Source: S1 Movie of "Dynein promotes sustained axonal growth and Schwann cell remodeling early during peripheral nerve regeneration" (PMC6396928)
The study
The authors cut ventral motor nerves with a laser in living 5-day-old zebrafish larvae and film the nerves afterwards, testing what the motor proteins kinesin-1 and dynein do in injured axons and in the surrounding Schwann cells.

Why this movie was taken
It belongs to a chimera experiment. About 10 wild type cells labelled with rhodamine-dextran were transplanted at the blastula stage into dync1h1-/- hosts, which lack the dynein heavy chain. Nerves were chosen that contained transplanted motor neurons and no other transplanted cell type along the ventral nerve path. Magenta marks transplanted wild type cells and their axons; green is Tg(mnx1:GFP), marking the mutant host's motor neurons and axons. Single panel, one transected nerve. The printed clock runs from 844 to 1084 mins, probably counted from transection, though this is not stated. The methods give one image every 15 min for axon time-lapses, so images may be repeated across video frames. White arrowheads are not explained. No scale is given.

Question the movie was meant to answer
After transection, how do wild type axons and mutant host axons in the same nerve behave over time, and do they differ?

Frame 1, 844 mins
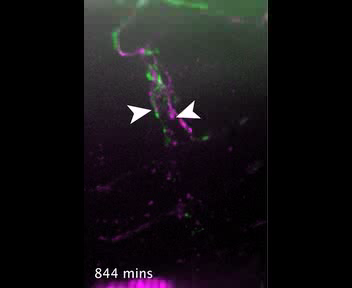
Each ventral motor nerve bundles motor axons that leave the spinal cord and run ventrally to the trunk muscle, accompanied by Schwann cells. Kinesin-1 carries cargo outward along axonal microtubules, while dynein carries organelles and signals back toward the cell body. In this nerve, rhodamine-dextran marks axons from transplanted wild type neurons and mnx1:GFP marks axons of the dynein-deficient host. Because no other transplanted cell type lies along the path, its Schwann cells should be mutant too. The two axon types therefore share one environment, and a difference between them would point to a need for dynein inside the neuron itself.

If the clock counts from transection, the nerve is about 14 hours past injury. In other zebrafish larvae, cut distal motor axons had fully degenerated by 6 hours and a first axon crossed the gap from about 11 hours (PMC6008306). Here, only wild type label runs unbroken from the spinal exit into a loosened, beaded bundle. Host mnx1:GFP is bright at the spinal exit, then missing from a short stretch that rhodamine alone bridges, and reappears as separate segments in the bundle. These could be stranded fragments of cut axons or living axons partly out of focus. The bundle splits into strands, one mostly host beside one mostly wild type, each marked by an arrowhead. Farther ventrally, only scattered puncta of both labels remain, probably debris; the faint oblique rhodamine-positive strands are of uncertain identity. One frame cannot show whether either population is growing.

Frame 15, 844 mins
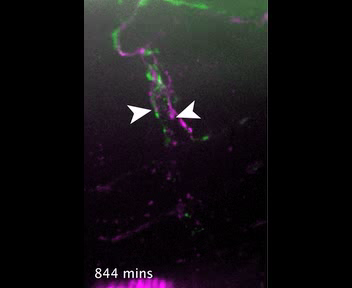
Neither the wild type nor the dynein-deficient axons changed over this interval. The clock still reads 844 mins and every axon segment and punctum keeps its place, so this is the same time point held on screen. Its small gain in sharpness comes from video compression. The stillness therefore says nothing about whether either population is growing or stalled.

The clearer view does call for more caution about where the living axons end. Just beyond its arrowhead, the rhodamine-dextran strand breaks into bright elongated pieces, and the host mnx1:GFP strand likewise thins into separate spots. These could be swellings along thin, intact axons, or fragments of degenerated distal axon that have not been cleared. The arrowheads probably mark the starting axon tips, or reference points for them. Extension or retraction at later time points, compared between the two labels, would separate these readings.

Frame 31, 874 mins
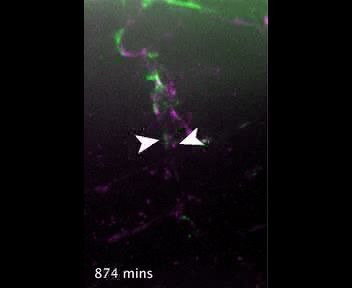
The tracked front moves ventrally, but only the wild type axons offer a plausible source of growth. Over 30 minutes both arrowheads move down the nerve path by similar distances, far more than the slight drift of the whole nerve, which supports reading them as the authors' tracking of axon tips. The growth itself is harder to see: the host mnx1:GFP patch and the rhodamine-dextran punctum now beside the arrowheads were already present at 844 mins. Thin new axons may be growing past those older fragments, or the fragments may be swellings along dim axons.

The dynein-deficient axons show no advance of their own. Their mnx1:GFP is still interrupted just beyond the spinal exit, where only rhodamine bridges the gap, and their bright segments in the bundle have not lengthened.

The oblique rhodamine strand with its mnx1:GFP-positive end shows no extension, and the right arrowhead bypasses it, so it is more likely residual debris or a stalled branch than the tracked axon. Its dimming coincides with compression and arrowhead overlap.

Whether mutant axons can regrow is therefore open. Kinesin-driven outward delivery could support some growth, perhaps with leftover maternal dynein, which lets these mutants survive to larval stages (PMC2880287).

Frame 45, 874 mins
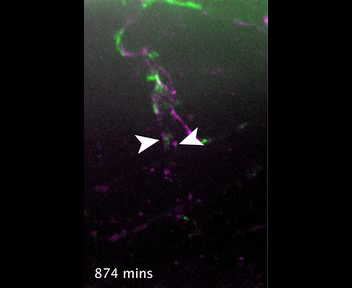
Neither the wild type nor the dynein-deficient axons changed here: the clock stays at 874 mins and every structure keeps its place, so this is one time point resolving as compression clears. It adds no evidence about growth rate.

The clearer view does correct my last note. The oblique rhodamine-dextran strand is a smooth, unbroken process running from the bundle to beneath the right arrowhead, so it is more likely an intact wild type axon branch than debris. The mnx1:GFP spot just past it could be a host axon tip alongside or a leftover host fragment.

At the arrowhead tips, a host patch mixed with rhodamine lies beside a wild type punctum, with only faint, patchy signal linking them to the bundle above. These could be growing tips on thin axons or old fragments. The host patch is the likelier fragment, because mnx1:GFP is also broken higher up, near the spinal exit. Later movement of these spots, with a continuous axon behind them, would support growth.

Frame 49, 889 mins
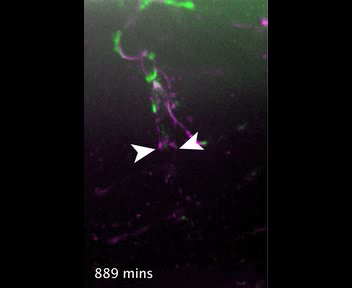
Wild type axon material now leads the bundle, while the dynein-deficient axons show no clear advance over these 15 minutes. Rhodamine-dextran forms a small cluster at each arrowhead, and a thin, beaded rhodamine-positive line now links the left cluster to the bundle above. That continuity favours a living axon with swellings over isolated debris. The left tip gains modestly beyond the slight ventral drift of neighbouring structures; the right barely does.

Host mnx1:GFP at the front is only faint and patchy between the clusters, and its bright segments stay higher in the nerve. The arrowheads may therefore both mark wild type axons rather than one genotype each. Without dynein, host axons may organise microtubules poorly at their tips, but dim label or focus could also hide thin axons.

The oblique wild type branch, with host signal at its end, moves only with the drift, so it has probably paused.

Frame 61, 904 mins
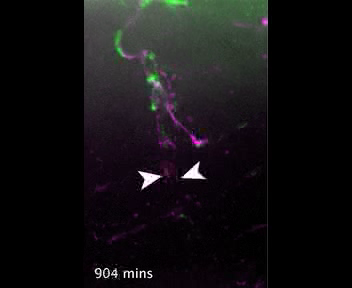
The authors' tracking now puts the growing front well ventral of where it was 15 minutes ago, and if that is right, wild type axons are probably responsible. Both arrowheads have jumped down the nerve path, while the nerve itself shifted slightly the opposite way. They now flank a dim rhodamine-dextran patch with no clear mnx1:GFP. That patch was already faintly present at 889 mins and is blurred by compression here, so fresh extension is not directly visible. An axon may have grown into older debris, or a thin process already there may have been recognised.

The two rhodamine-positive clusters stayed behind, so they are more likely swellings, branch points or debris than the advancing tips I suggested. Dynein-deficient axons still show their bright segments high in the nerve and only faint signal near those clusters, consistent with stalling, though thin host axons could be missed.

The oblique wild type branch, its end now uncovered, carries strong rhodamine-dextran where the host spot sat at 889 mins, and that host spot is no longer distinct. The wild type axon may have grown over it, or the host fragment may have been cleared or left focus.

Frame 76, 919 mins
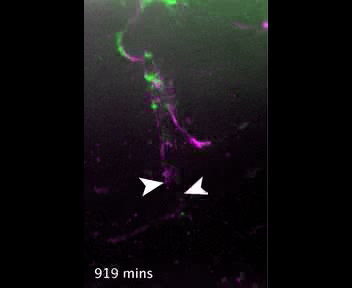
Wild type axons probably continue to grow ventrally, and the case for a living axon behind the left tip is stronger. The dim patch I described at 904 mins resolves into two short rhodamine-dextran groups, one near each arrowhead, so both may mark wild type processes. By 919 mins the left group is brighter, and a rhodamine-positive line now partly bridges the gap up to the older cluster, as expected if an axon thickens or fills with label behind its tip, although compression is patchy here.

The left arrowhead advances modestly and the right about twice as far, both beyond the small tissue shifts. Little signal is visible at the right tip, so its faster advance rests mainly on the authors' tracking.

Dynein-deficient host axons keep their bright mnx1:GFP segments high in the nerve and show no clear signal at the front, again consistent with stalling. The oblique wild type branch reaches only marginally farther, too little to call growth.

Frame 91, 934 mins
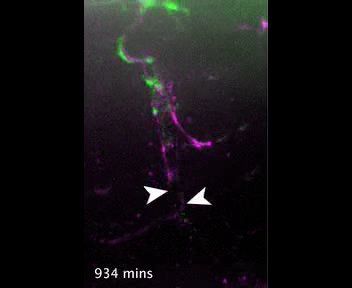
Wild type axons are still the best candidates for the growth front, and both tracked tips advance ventrally by similar distances. The left arrowhead moves well beyond the small shift of nearby distal structures. Behind it, rhodamine-dextran signal that was broken into segments now forms a nearly unbroken line from the upper bundle through the ring-like cluster, with a faint trace toward the tip. That continuity makes a single living axon more likely than a row of debris, although the sharper view here may also have revealed an existing process.

The faster advance I noted on the right does not persist. As compression cleared at 919 mins, faint rhodamine signal appeared at that tip, so the tracking there has some direct support. The tip now nears an older rhodamine-positive strand and a host mnx1:GFP punctum, both already in place, so it could soon be confused with them.

Dynein-deficient axons reach nowhere near this front, but they may be starting to move. Near the spinal exit, mnx1:GFP now covers more of the stretch that rhodamine alone bridged before, narrowing the host gap by nearly half. This could be slow regrowth from the host stump, or host axons coming into focus. The oblique wild type branch's bright end holds its position.

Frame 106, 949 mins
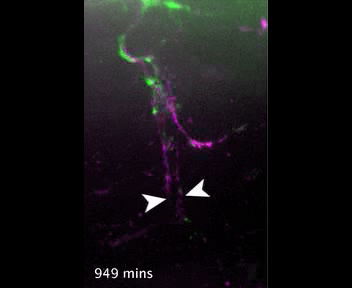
The left wild type axon now shows its most direct sign of ventral growth, while the right tracked tip retreats for the first time. With neighbouring spots nearly still, the left arrowhead advances, and rhodamine-dextran extends ventrally from the former cluster to just short of it, as expected if an axon fills behind its tip.

The right arrowhead moves back dorsally by a similar distance. Yet a thin rhodamine strand, already present at 934 mins as compression cleared, still runs past it toward the older distal strand. This could be partial retraction of one axon beside older material, common in exploring growth cones, or revised tracking. A faint spot with some mnx1:GFP there might be a host tip, but compression makes this uncertain. Higher up, host mnx1:GFP covers about as much of the stretch beyond the spinal exit as at 934 mins.

The oblique wild type branch is no longer paused. As the 934 view cleared, a thin rhodamine-positive process appeared beyond its bright end, as expected of a fine leading process ahead of a thicker shaft. The view there has not yet refreshed at 949 mins, so further growth cannot be judged.

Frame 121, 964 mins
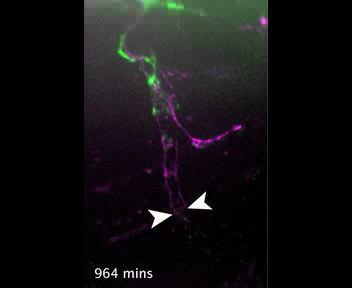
Two wild type axons now appear to be growing ventrally side by side: each tracked tip has a thin, nearly unbroken rhodamine-dextran process behind it. Both tips advance by similar distances while nearby distal debris shifts slightly dorsally, so tissue drift cannot explain the gain. The right tip more than recovers its earlier retreat, which fits a growth cone pausing and resuming, although revised tracking remains possible. The spot I suggested might be a host tip at 949 mins looked rhodamine-positive once that view cleared, so it was probably wild type.

The oblique wild type branch has also grown. As the 949 view cleared, its label reached the old pale patch, a gain about as large as those of the tracked tips. By 964 mins the new outer part is a bright, continuous process ending in a swelling, while the cluster at its bend shrinks. Cytoplasm and label have probably moved forward as the new axon thickened.

Dynein-deficient axons show no process at the front, but high in the nerve their mnx1:GFP now turns the bend beyond the spinal exit and runs down to the first bright segment, where it was broken before. Host axons may therefore be regrowing slowly, though focus could contribute. With wild type axons far ahead among presumably mutant Schwann cells, this increasingly suggests a need for dynein within the neuron.

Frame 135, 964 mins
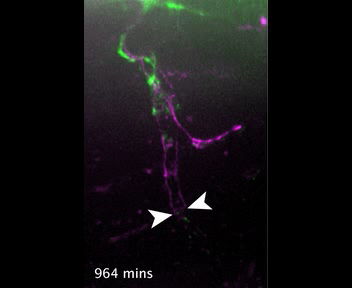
Neither wild type nor dynein-deficient axons changed here: the clock stays at 964 mins and every process keeps its place, so this is the same time point seen more clearly, with no new evidence about growth rate.

The clearer view qualifies two points. I called the leading processes two wild type axons, but the right one can be followed dorsally only to about the level of the small mixed cluster, and rhodamine-dextran signal bridges the pair lower down. They could equally be two branches of one regrowing axon, or two axons touching.

Host mnx1:GFP also appears as a small spot just ventral to the tracked tips, in line with fainter spots farther on. No mnx1:GFP-positive process links it to the bright host segments high in the nerve, so it is more likely uncleared debris of a severed host axon than a growing tip. Wild type tips may therefore be entering the old nerve path, where host fragments still lie.

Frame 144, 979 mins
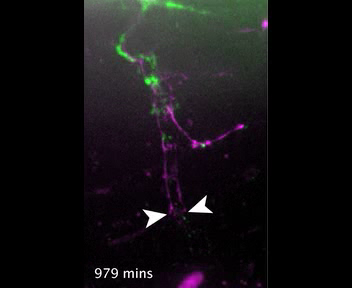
The wild type axons pause at their front over these 15 minutes. The right tracked tip moves ventrally only about as far as nearby debris, and the left gains nothing. The rhodamine-dextran process behind the left tip stays continuous and ends in a brighter swelling, perhaps a growth cone widening as it samples the path. Faint signal reaches just beyond both tips, so a thin leading process could be missed.

The dynein-deficient axons show no new process at the front. High in the nerve, however, mnx1:GFP now runs almost unbroken across the stretch beyond the spinal exit that it lacked at 844 mins. Their bright segment below forms two rounded beads, possibly cargo-filled swellings in stalled axons, though a focus change could also separate them.

On the oblique wild type branch, the bend condenses into bright spots, one now mnx1:GFP-positive. This spot may be a host fragment brought there or into focus; the branch itself barely lengthens.

A large rhodamine-positive body appears far ventrally. A similar one lay at the ventral edge at 844 mins and was gone at the next time point, so this is probably a donor-derived cell shifting briefly into view rather than one invading the nerve. It lies beyond the tips and cannot yet be tied to their pause.

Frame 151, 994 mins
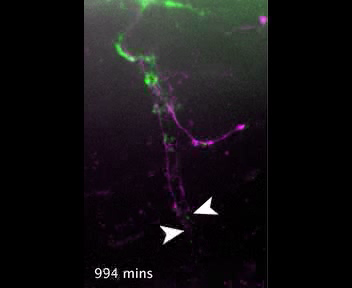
The left wild type axon probably resumes ventral growth after its pause and now leads the right one. Its tracked tip advances well past the host mnx1:GFP punctum, while nearby debris shifts slightly dorsally. Only faint rhodamine-dextran reaches the new tip, and the brighter swelling stays behind, so a thin process may have pushed on from it. Some of that faint trace was already visible beyond the tip at 979 mins, however, so tracking may be catching up with earlier growth. The right tip shows little net ventral gain. If the two are branches of one axon, growth may be favouring one of them.

The dynein-deficient axons still show no process at the front. Their two beads now look like one ring-like patch, which weakens my idea of discrete cargo-filled swellings and favours a focus or compression effect. The oblique wild type branch does not lengthen, although its bend looks smoother. The large ventral rhodamine-positive body has gone while the left tip advances, making it unlikely to be a lasting obstacle.

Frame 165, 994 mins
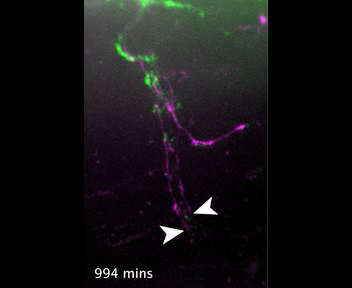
Neither the wild type nor the dynein-deficient axons changed here: the clock stays at 994 mins and compression is clearing from one time point, so there is no new evidence about growth rate.

The clearer view does strengthen the case for a living wild type axon at the left tip, because rhodamine-dextran now continues from the swelling to the arrowhead, with a spot just beyond. The right process also has a likelier origin. A faint rhodamine-positive line runs dorsally from it, past the level where I lost it at 964 mins, toward the oblique wild type axon. It is probably a branch of that axon, or an axon running against it, while the left process joins the bundle separately. One wild type neuron may thus be sustaining both a paused oblique branch and a ventral one.

The dynein-deficient axons' ring-like patch persists as the view sharpens, so its shape is not just compression; a hollow swelling or clustered fragments could produce it.

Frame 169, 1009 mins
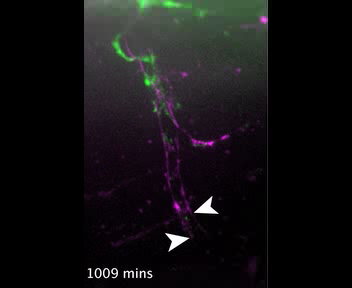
The wild type axon's oblique branch probably retracts while its ventral branch persists, the first sign of the neuron withdrawing from one route. Its bright end pulls back toward the bend by more than twice the left tip's advance, leaving faint puncta ahead that could be a thin trailing fibre or shed pieces. Label draining from an intact thin branch, or tilt out of focus, could look similar.

The right ventral process is now more continuous with rhodamine-dextran up to the oblique axon, strengthening the shared-origin reading, and cytoplasm may be redistributing between branches. Its tracked tip holds still, though a very faint line runs just beyond it.

The left wild type tip advances again while nearby puncta barely shift, but it reaches a spot already faintly present at 994 mins.

Dynein-deficient axons still show no process at the front. Their ring-like patch is now compact, so the hollow swelling I suggested was short-lived or focus-dependent.

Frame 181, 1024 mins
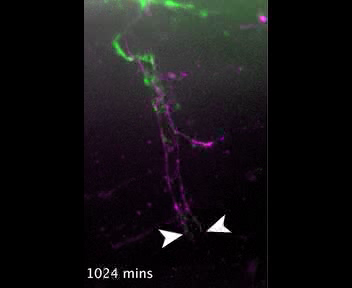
The right wild type process is now the one gaining ground while the left pauses or slips back. Its tracked tip, held still at 1009 mins, jumps ventrally by far more than the slight drift of nearby puncta and draws almost level with the left. It lands at the end of the very faint line already visible beyond it, so tracking may be catching up with a thin leading process rather than recording a 15-minute burst. The left tip shifts slightly dorsally against that drift, and its swelling dims, which could be a small retraction or lost detail, since compression is heavy at both tips.

The oblique wild type branch continues to shorten and dim at its end, strengthening the retraction reading. If it shares an axon with the right ventral process, the neuron may be withdrawing from one route while investing in the other, but that link remains a guess.

Dynein-deficient host axons still show no clear process reaching the front.

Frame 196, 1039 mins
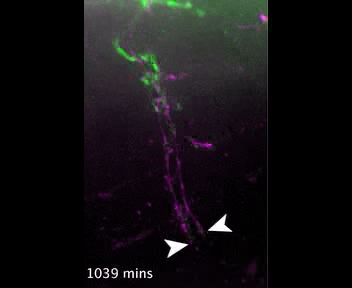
The left wild type process takes the lead again while the right one holds its position. The left tracked tip moves well ventrally although neighbouring puncta stay still, and rhodamine-dextran now concentrates farther along the process, in a new swelling close behind the tip, as the older swelling dims. Cytoplasm has probably shifted forward into the growing end. Some of this advance was already present: once the 1024-minute view cleared, a faint process ran past the arrowhead. That view also showed a bright swelling, so the small left retraction I suggested was probably compression.

The right process is brighter and smoother up to its stationary tip, more like thickening behind a paused growth cone than lengthening.

The oblique wild type branch now seems cut off from the bundle, but that gap falls in a compressed patch, so breakage cannot be inferred; its bright end barely moves.

Dynein-deficient axons now form an unbroken mnx1:GFP line from the spinal exit round the bend and down into the bundle. Because the host gap has closed over several time points rather than all at once, slow regrowth is more likely than a focus change, but the line still stops far short of the front.

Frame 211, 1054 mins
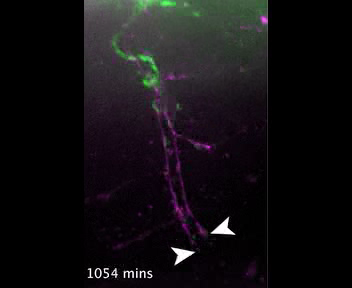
The left wild type axon continues to grow ventrally, while the right one probably pauses with a widening tip. The left tracked tip advances four to five times as far as the small ventral drift of nearby puncta. Rhodamine-dextran thins toward it and is only faint at the arrowhead, and some faint signal already lay beyond the old position, so part of the gain may be late tracking. The right tip moves only with the drift, but its end is now a brighter, rounded swelling, as expected if cytoplasm collects in a paused growth cone.

The oblique wild type branch was not cut off at 1039 mins: once that view cleared, a thin rhodamine-positive fibre joined it to the right process, and it remains now. This favours one axon with two branches, though contact between two axons is possible. The branch has stopped shortening.

Dynein-deficient axons keep their continuous curve from the spinal exit into the bundle, now thick down the bend and ending in a hooked patch. They have probably regrown across this first stretch, but show no ventral outgrowth near the front.

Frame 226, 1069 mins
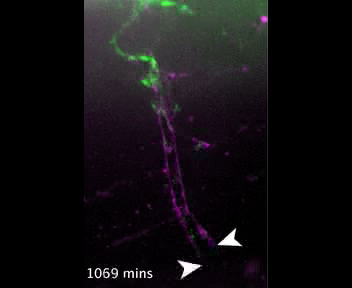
Both wild type processes now appear to grow ventrally together, and the right one has probably left its pause. Both tracked tips advance by similar distances while nearby debris shifts slightly dorsally, so drift cannot account for it. On the right, the rounded rhodamine-dextran swelling stays in place and a smaller spot appears ahead of it at the new tip, as if a thin leading process pushed out and began to fill. On the left, label fades before the arrowhead, so that gain rests more on the authors' tracking.

The oblique wild type branch again looks detached, but its connecting fibre was clear throughout the 1054-minute view and the gap falls in a compressed patch, as at 1039 mins, so I would not call it severed.

Dynein-deficient axons may be spreading along wild type ones. As the 1054 view cleared, pale mixed signal ran down the upper part of the right process and out along the oblique branch's connecting fibre, both of which carry more mnx1:GFP than the lower wild type processes. A thin host axon could lie alongside there. Near the front, only small host puncta lie between the wild type processes, with no host process linking them to the nerve above, so they are probably uncleared fragments that the wild type axons are growing past.

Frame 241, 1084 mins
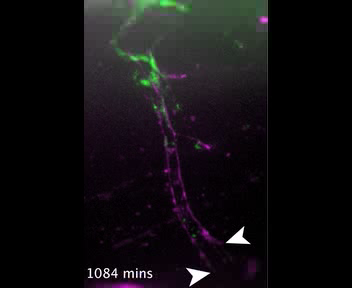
Both wild type axon tips grow again, but in different directions. The left tracked tip continues ventrally, well beyond the slight drift of nearby puncta, with faint, patchy rhodamine-dextran behind it. The right tip gains similar ground mostly sideways: its process now bends past the swelling and runs smoothly to the arrowhead, probably as its growth cone steers off the shared path. Faint rhodamine signal between the tips could be another fine branch. A short rhodamine-positive side process, already lying beside the upper bundle, now joins it through a mixed-signal link.

The oblique branch's connecting fibre is visible again, so its apparent detachment at 1069 mins was compression. A bright mnx1:GFP spot now sits against its end, either a host tip or a fragment back in focus.

Dynein-deficient axons hold a continuous line through the upper nerve, with pale mixed signal partway along the wild type processes, but only isolated host puncta lie near the front. Over these four hours, wild type axons advanced far, while host axons closed only the short gap beyond the spinal exit and perhaps followed wild type axons a little farther. With presumably mutant Schwann cells around both, this supports a need for dynein inside the neuron, though one nerve cannot prove it and dim host axons could be missed.

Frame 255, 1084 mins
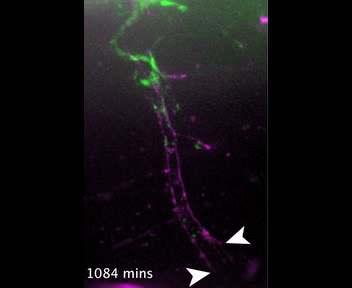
Neither the wild type nor the dynein-deficient axons changed here: the clock stays at 1084 mins and every process keeps its place, so this is the final time point seen more clearly, with no new evidence about growth rate.

The clearer view strengthens the left wild type tip, because rhodamine-dextran now runs as a thin, nearly continuous line almost to its arrowhead. It also qualifies my claim that the right tip steers off the shared path. Besides the sideways process, faint rhodamine-positive strands continue ventrally from near the swelling, so the growth cone may have split into several fine branches, though older material there could look similar.

Pale mixed signal beside the wild type process extends from the upper bundle to roughly where the oblique branch leaves. Some dynein-deficient axons may therefore reach partway down the nerve, perhaps using wild type axons as a track. Only isolated host puncta lie near the front, so the contrast in far-reaching growth still holds.

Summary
Ventral motor axons that are cut must rebuild their distal part from the stump, using kinesin-driven outward delivery and dynein-driven return transport and microtubule organisation. Here wild type axons (rhodamine-dextran) and dynein-deficient host axons (mnx1:GFP) share one nerve, with presumably mutant Schwann cells. At 844 mins only wild type label runs unbroken from the spinal exit into the bundle; host label is interrupted just beyond the exit and reappears as separate segments, with scattered puncta, probably debris, farther ventrally. The tracked front moves ventrally by 904 mins, although continuous axons behind it are not yet clear. By 964 mins two thin wild type processes reach the front. They advance in turns, with pauses: the left leads at 994 mins, the right catches up at 1024 mins, and by 1084 mins the left is well ahead while the right bends sideways. An oblique wild type branch grows out and fills between 934 and 964 mins, then shortens from 1009 mins. Host label closes its gap gradually, from 934 mins to an unbroken line into the bundle by 1039 mins, but below that shows only mixed signal partway down and isolated puncta near the front.

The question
The movie answers it partly. Wild type and host axons clearly differ in visible reach: the frames at 964, 1024 and 1084 mins show rhodamine-dextran processes lengthening ventrally, while no continuous mnx1:GFP process reaches the front. Host axons are not inert, however: they probably regrow slowly through the first short stretch. Because the host surroundings are presumably mutant, this suggests that dynein in the neuron supports regrowth and that Schwann cell dynein is not essential for it, although maternal dynein lets these mutants reach larval stages (PMC2880287) and some might remain. The authors' other movies agree: over similar clock times, a wild type nerve (S2) regrows two strands far ventrally, while in a dynein mutant nerve (S3) the axons stay in the dorsal part of the field to 1327 mins. The early advance here, 844 to 904 mins, rests largely on the authors' arrowheads. Dim host axons could be missed, transection and earlier hours are not shown, and one chimeric nerve cannot establish cause.

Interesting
1. The oblique wild type branch grows, then shortens while the ventral processes persist (934 to 1084 mins). One neuron may be withdrawing a misdirected branch and investing in another. A side process also shortens in the wild type nerve of S2 while ventral strands grow, but there it later re-extends, so this may be normal exploration. I am fairly sure of the shortening, but not of the shared origin. Single-neuron labelling, then laser removal of one branch, would test this.

2. The two wild type processes run side by side with a fairly steady gap, and host puncta lie between them near the front at 1084 mins. They may follow opposite edges of a Schwann cell strand that holds axon debris. Paired strands also form in the wild type nerve of S2, so the pairing does not need mutant surroundings. The spacing is clear; the explanation is a guess. Imaging labelled Schwann cells and phagosomes, or ablating those cells, would test it.

3. Host mnx1:GFP covers about a third of the stretch beyond the spinal exit at 844 mins and all of it from 1039 mins, and mixed signal later extends partway down. In wild type nerves, follower axons grow along a pioneer axon (PMC6008306), so mutant axons may be slow followers using wild type axons as a track. The steady rise argues against a chance focus change but does not exclude it; my confidence is moderate for the regrowth and low for the tracking. Longer imaging with a membrane label, in mutants with and without wild type axons, would test it.

